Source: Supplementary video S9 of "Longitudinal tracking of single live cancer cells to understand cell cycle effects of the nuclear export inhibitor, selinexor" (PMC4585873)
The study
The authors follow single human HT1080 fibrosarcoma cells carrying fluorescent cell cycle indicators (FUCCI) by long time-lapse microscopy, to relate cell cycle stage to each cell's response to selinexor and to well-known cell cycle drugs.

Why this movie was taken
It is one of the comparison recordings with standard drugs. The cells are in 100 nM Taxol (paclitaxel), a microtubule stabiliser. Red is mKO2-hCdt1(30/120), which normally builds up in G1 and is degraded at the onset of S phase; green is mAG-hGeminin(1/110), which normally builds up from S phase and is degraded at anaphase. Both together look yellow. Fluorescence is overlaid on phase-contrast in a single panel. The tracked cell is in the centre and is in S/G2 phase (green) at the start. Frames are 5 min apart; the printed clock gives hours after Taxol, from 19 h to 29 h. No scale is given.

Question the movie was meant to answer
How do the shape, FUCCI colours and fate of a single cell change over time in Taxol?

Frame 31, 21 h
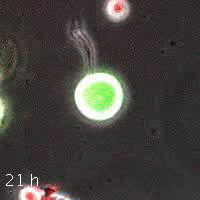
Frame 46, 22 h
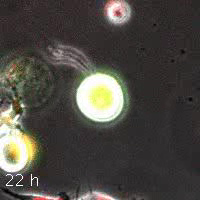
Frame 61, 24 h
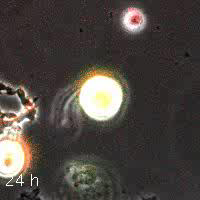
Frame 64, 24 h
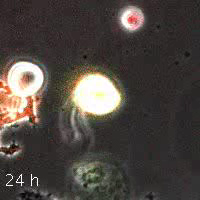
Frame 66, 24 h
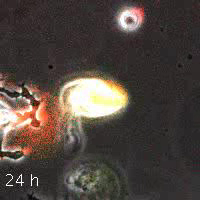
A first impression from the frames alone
Cdt1 reporter builds up in a rounded, undivided cell while geminin persists. Seen: the round cell goes from geminin alone through a mixed signal to a Cdt1-weighted fringe, with no furrow or respreading. Established: the Cdt1 fragment is removed by SCF-Skp2 in S/G2 and normally marks G1, so the usual reading of a mixed signal as G1/S fails here. Inference: the fragment escapes removal during prolonged mitosis, perhaps because the kinase mark it needs is lost. Slow maturation of mKO2 made before rounding could also contribute.

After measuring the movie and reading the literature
G1 marker returns in cell stuck in mitosis
A cancer cell held in mitosis by Taxol slowly regains a red marker that normally signals the G1 phase, while keeping its green dividing-cell marker; this is real, but the source paper already reports it for this very movie.

What cannot be tested comes first. These are compressed colour overlays: green is partly clipped from the start, red clips from about frame 45, and no movie blocks protein synthesis, Skp2 or cyclin A. The rise can be checked; its cause cannot.

The rise is real. The Taxol cell rounds at about frame 25 and shows no furrow or respreading up to frame 62. With grey phase light subtracted, central red is about 30 before rounding, dips to 15-25, then climbs steadily to 109-119 by frames 40-45. In the unsaturated fringe, red stays near 1 until frame 43 and reaches 12-23 by frames 57-65. The fringe is red-weighted only at the end, as the cell begins to deform. A separate red body does not brighten.

It repeats in S8 with a kinesin-5 inhibitor, in the tracked cell and two neighbours. In all, red rises in 4 of 4 measurable arrested cells, but only one of these is in Taxol. A second Taxol cell at the edge looks yellow then orange and could not be tracked. Controls stay low: two normal mitoses (5-14) and a long G2 arrest (5-11), both with green clipped, and an etoposide cell that dies green (2-7). So neither bleed-through, long geminin presence, nor death alone readily explains the rise. Death from mitosis by this drug was not separately controlled.

The best inference is that the Cdt1 fragment is no longer removed during prolonged mitosis. Cyclin A-CDK marks Cdt1 for Skp2, so loss of cyclin A is a candidate. Against it as a full account, full-length Cdt1 is heavily phosphorylated yet present in nocodazole-arrested cells. Maturation of mKO2 made earlier is less likely, since red still rises 2.5-3 h later, but it is not excluded.

None of this is new. The paper states that arrested cells regain red without losing green, cites this movie for Taxol and infers lower SCF ligase activity. Fig. 2c plots it for a kinesin-5-inhibited cell, Supplementary Fig. S1g shows it in the population and the S9 legend describes it. The nearest other paper opened, PMC4696839, shows the same sequence in HeLa with a mitotic marker.

What is left is timing. Red clears its baseline 25-50 min after rounding, depending on the baseline chosen, while the legend scores yellow at 2 h 30 min. A colour threshold would lag the onset anyway, and this rests on two cells. The first reader described the picture correctly; its interest is low because the source makes the point.

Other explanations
1) Slow maturation of mKO2 made before rounding: about 0.1 as main cause, may contribute. Against: fringe red still rises 2.5-3 h after rounding; a rapidly degraded fragment should leave a small immature pool (inference). Not excluded; needs a synthesis block. 2) Green bleed-through: under 0.05. Clipped-green controls give R-B of only 5-14, and Fig. 2c shows red rising while green is nearly flat in a kinesin-5-inhibited cell. Caveat: clipping hides how much brighter the rounded cell's green is. 3) Display rescaling, saturation or splice: under 0.03 as cause (red body flat, steady rise), though saturation makes late core colours unreadable. 4) Rounding geometry: under 0.05 as main cause; red rises over frames 29-45 while area changes only from about 2200 to 1900 px, and normally rounded S1 cells do not turn red. 5) Autofluorescence of a dying cell: about 0.05 for the main rise, possible for the late orange fringe. One etoposide death stays green, but that is interphase death by another drug. 6) Slippage into G1: under 0.05 up to frame 62; no respreading and green persists.

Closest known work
Nearest: PMC4585873 (source, opened), same movie, same observation, same broad cause. Next: PMC4696839 (opened), HeLa-Fucci cells in KPU-300 are first only green in mitosis, then gradually gain red; double-positive cells are phospho-histone H3 positive and die by mitotic catastrophe; different drug and line. It cites Honda-Uezono et al. 2012, 'Unusual expression of red fluorescence at M phase induced by anti-microtubule agents in HeLa cells expressing Fucci' (not found in PMC, not opened), which the source says included Taxol. PMC4370595 (opened): endogenous Cdt1 begins to accumulate in M phase; full-length protein, blots. PMC7473519 (opened): cyclin A/CDK1 hyperphosphorylates Cdt1 in G2/M. PMC1621056 (opened): review of cyclin A/CDK-Skp2 removal. Left as new: only a possible earlier onset than the scored time.

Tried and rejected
Core green as a level (clipped). Core red after frame 45 (clipped). Blob centroid after frame 64 (jumps to a touching neighbour). Reading the G-B decline at frames 57-65 as geminin loss (B rises while R and G are clipped). The left neighbour in this movie also turns yellow then orange by eye, but it enters and leaves the edge and mixes with debris; the peak finder jumps between objects, so it is not counted. S8 right neighbour after frame 71 (tracker moves to the central cell). Searches did not find the Honda-Uezono or Kaida papers.

